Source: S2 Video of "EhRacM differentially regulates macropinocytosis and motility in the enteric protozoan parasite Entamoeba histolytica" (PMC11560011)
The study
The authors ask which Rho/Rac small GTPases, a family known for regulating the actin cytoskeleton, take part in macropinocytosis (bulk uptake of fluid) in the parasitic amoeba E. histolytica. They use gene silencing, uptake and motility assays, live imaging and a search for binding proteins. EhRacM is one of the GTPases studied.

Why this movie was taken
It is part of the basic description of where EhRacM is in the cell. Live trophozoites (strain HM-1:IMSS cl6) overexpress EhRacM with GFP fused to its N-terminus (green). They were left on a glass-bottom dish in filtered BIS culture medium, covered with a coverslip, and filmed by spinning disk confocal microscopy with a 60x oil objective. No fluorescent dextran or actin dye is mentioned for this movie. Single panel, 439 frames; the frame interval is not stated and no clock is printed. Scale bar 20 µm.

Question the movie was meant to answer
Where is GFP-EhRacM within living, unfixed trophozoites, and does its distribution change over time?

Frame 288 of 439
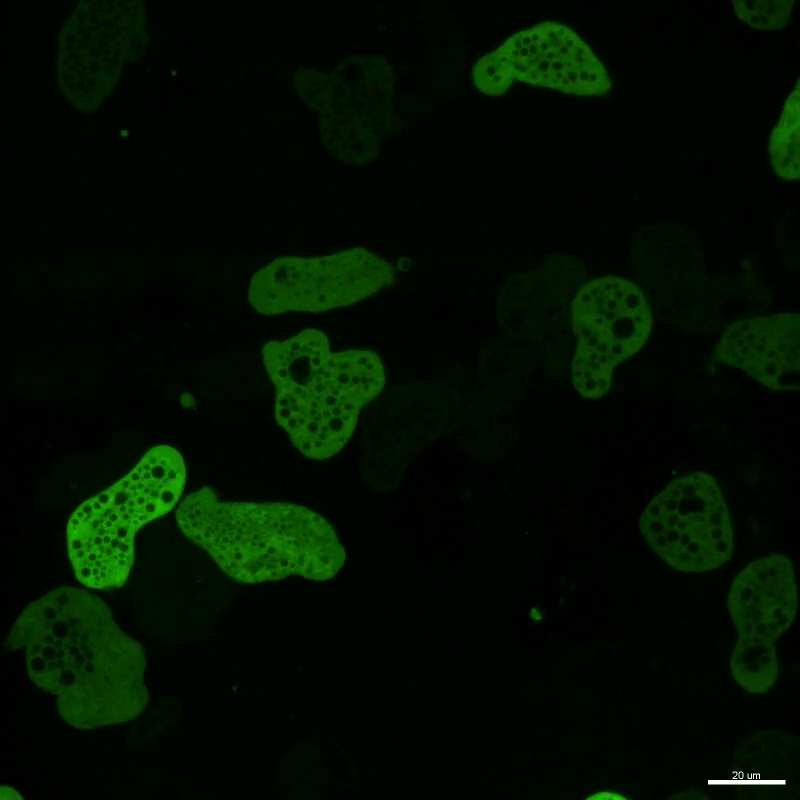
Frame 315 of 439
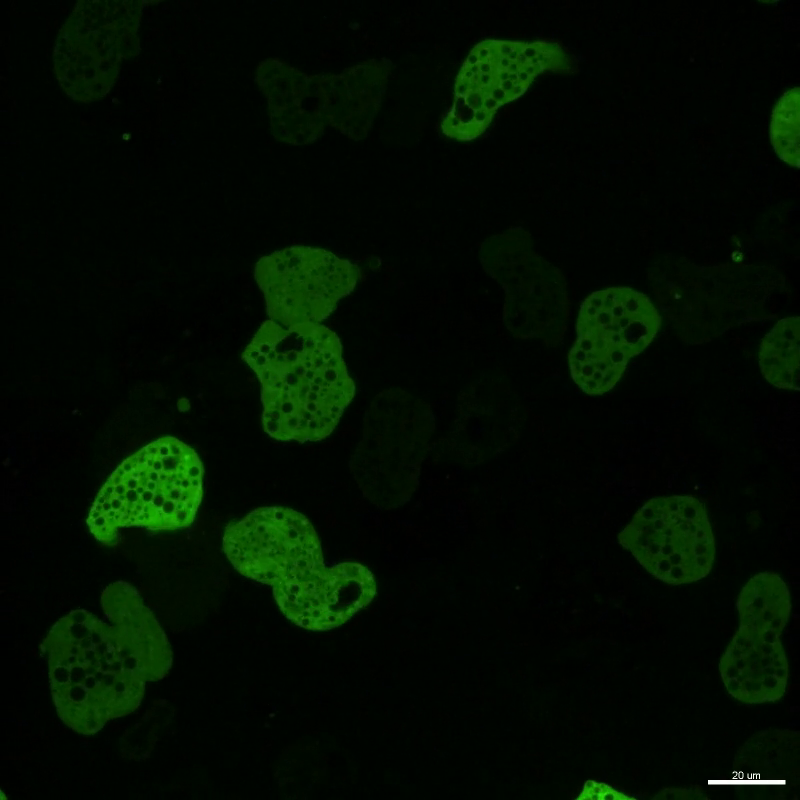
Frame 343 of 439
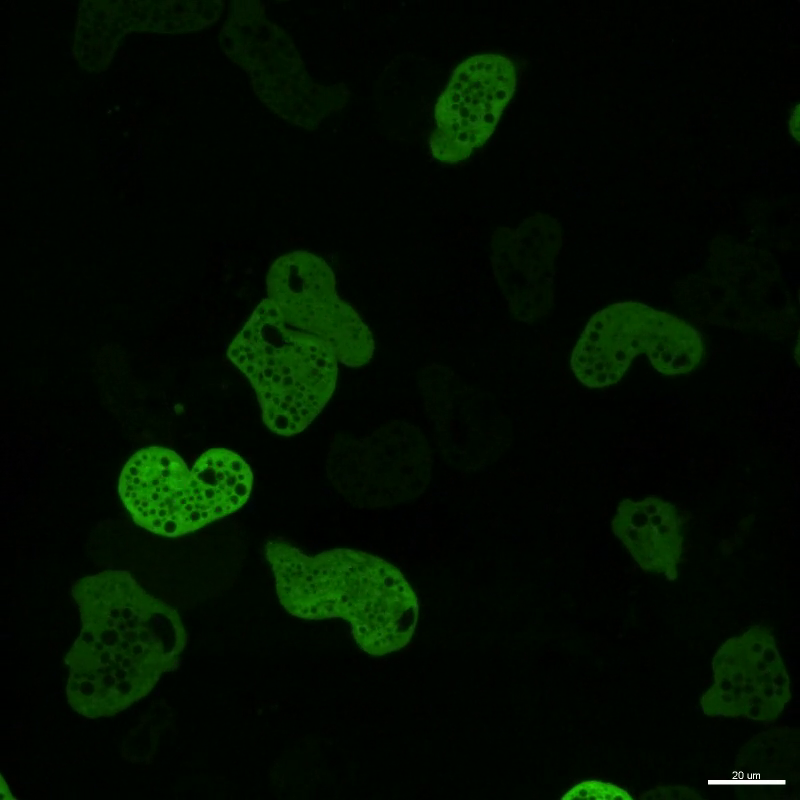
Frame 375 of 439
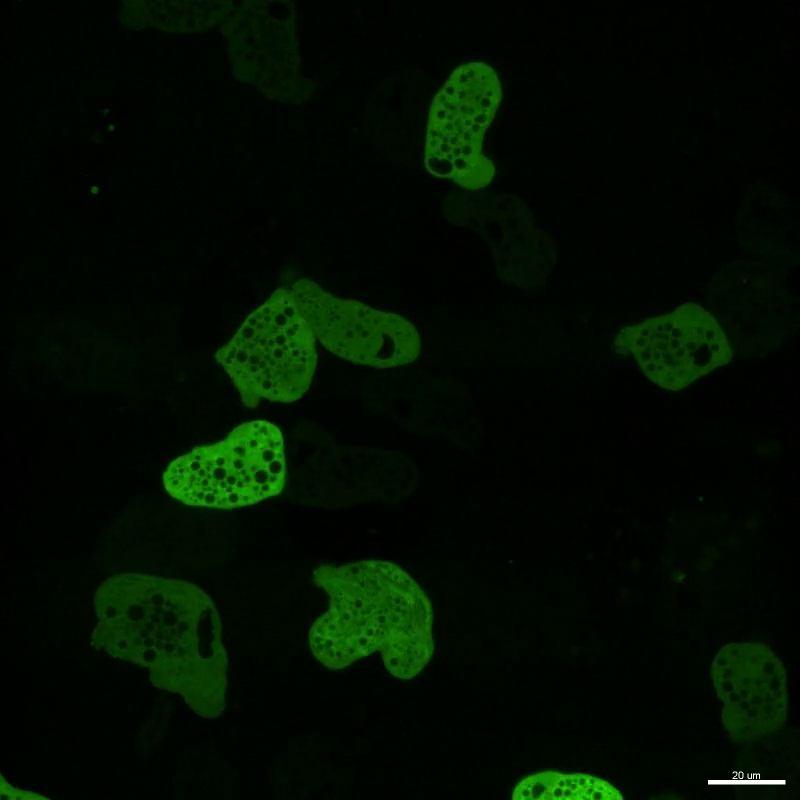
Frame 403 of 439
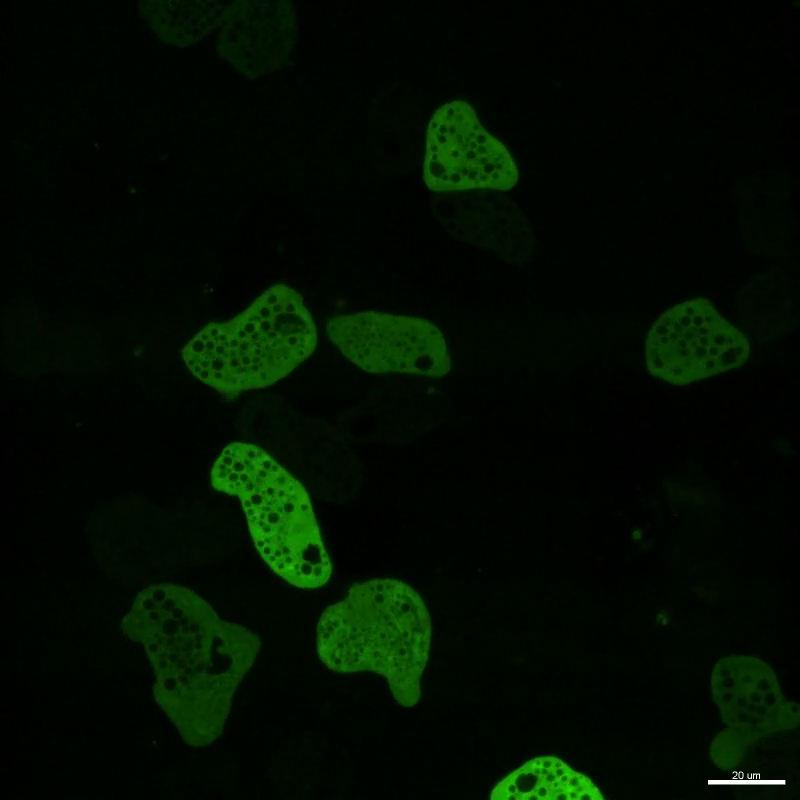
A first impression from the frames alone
Large cavities repeatedly appear at the base of the cleft beside a bleb neck. Seen: in the heart-shaped brightest cell at 338 a dark cavity lies directly under the notch, and the notch then becomes shallow and is gone by 363. In the streaked cell a cavity appears at the neck of a new lobe and moves into it. The brightest cell again has a cavity at its neck at 388. Established: classical macropinocytosis uses actin-rich cups, and in other work tagged EhRacM is absent from forming cups, so a missing rim is uninformative. Inference: a blebbing amoeba could trap medium when the cleft beside a neck is zipped shut as the neck widens, a cup-free route of fluid uptake. The main alternative, favoured by the 417-427 sequence, is that pre-existing soft compartments are squeezed at necks by flow.

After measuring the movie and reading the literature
Old vacuoles probably drift past bleb necks
Large dark compartments near the notch beside an amoeba's bulging lobe look like freshly trapped fluid, but in the one of three episodes that can be followed from the start the compartment was already inside the cell before the notch formed, and the other two do not settle where theirs came from.

What is missing comes first. The decisive tests, dextran in a cavity that is new at a neck and a z-stack, cannot be made on this movie, and the S3 movie supplied no such cavity.

Trophozoites of Entamoeba move by pushing out rounded lobes joined to the body by a neck, with a cleft beside it. The first reader saw large dark cavities near such clefts and asked whether the amoeba traps medium as the cleft closes.

The cavities are there in 3 of 3 episodes, but in the one that can be followed throughout, the cavity does not form at the notch. In the brightest cell it is visible from frame 300, about 25 frames before the lobe, and 11-17 um from any concavity. It moves under the notch and into the lobe. In plane, cytoplasm of at least 0.76 of the normal signal always lies between it and the outside.

Two episodes stay open. In the streaked cell a cavity fades in at mid-neck and reaches 30 um2 by frame 306, at least 3.4 um from a cleft that is still open. A vacuole rising into focus would do this, and a cavity in the same cell had left the plane between 262 and 266, but that is inference. In the brightest cell at 388 the cavity predates the neck named by the reader. Yet it first shows as a faint patch at about 370, roughly 5 um from the notch of an earlier lobe that had just filled in. This fits the reader's idea as well as it fits the older cavity returning to focus.

If necks commonly made cavities, cavities might crowd beside clefts. They do not: 231 sections lie a median 8.7 um from the nearest deep cleft, as do depth-matched random points; 11% against 14% lie within 5 um; mean rank is 0.523, interval 0.461-0.592. The survey counts positions, not first appearances, so a rare event could hide.

In S3, one large cavity in one lobed cell, by eye about 7 um from the neck, has red signal 5-9 against 141 in the medium. It was there before its side lobe, so it only shows that such cavities can be old and dextran-free.

In what I opened, the paper reports cup-derived uptake and nothing on necks. Invaginations at bleb bases in mammalian cells do not lead to endocytosis; bleb-associated uptake is known in virus entry.

Verdict: most likely older vacuoles carried past necks and through focus. Seen in one of three episodes; the cause and the origin in the other two are untested. A cup-free uptake route is not supported.

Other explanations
1. Medium trapped by closure of the cleft (first reader): about 6%. For: (c) fades in at about 370 roughly 5 um from a notch that filled at 366-370; (b) appears within two frames in a neck; cavity and notch are close at 334-340. Against: in (a) the cavity predates the notch; in (b) the cleft is still open when the cavity appears; no enrichment. A cavity near the lobe was also last seen dimming at 356-358 in the same cell, so (c) may be the (a) cavity returning to focus, not shown. Out-of-plane closure is not excluded in (b) or (c).
2. Ordinary cup-derived macropinosome arriving from another plane: possible earlier origin in all three, untestable without dextran; it is compatible with the flow reading.
3. Real swelling or fusion near the neck: about 7%, may coexist; area in (a) goes 7.6 to about 20 um2 over 326-334, which z-shift could also give.
4. Nucleus: about 2%. Strong shape change and near-outside darkness argue against; no nuclear marker.
5. Splice or saturation artefact: no sign.

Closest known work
PMC11560011 (passages opened): same cells; dextran enters through GFP-EhRacM-negative cups; neck cavities not found in it. PMC13213987 (passages opened), nearest by location: sub-bleb invaginations form de novo at bleb bases in mammalian cells, without endocytosis; here instead (a) is a free vacuole already in the body. PMC3009604 (passages opened): blebbing linked to macropinocytosis in virus entry; different cells, no cleft closure seen in the passages. PMC13327543 (passages opened): EhGEFM at pseudopods and cups; no neck route found. PMC9944300 (abstract opening only, not opened): giant vacuoles as inverse blebs in endothelium. Searches match titles and abstracts only. What is left as new: nothing established.

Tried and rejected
First automated run switched from the brightest to the streaked cell at 288; only its streaked-cell numbers are used. Second tracker locked on a wrong vacuole, discarded. Third was seeded by hand-read positions; frames 333 and 341-351 excluded. First survey crashed (second half) and was rerun. My earlier statements that (c) meets the 'present before the cleft' condition, and that S3 meets the 'new neck cavities lack dextran' condition, are withdrawn: an earlier notch lies near the place where (c) first shows, and the S3 cavity was not new. Not run, no calls left: barrier test for (b) and (c), tracking across 356-376, first-appearance survey, S4 frame by frame, Figs 4, 6-8, 10 and S12.

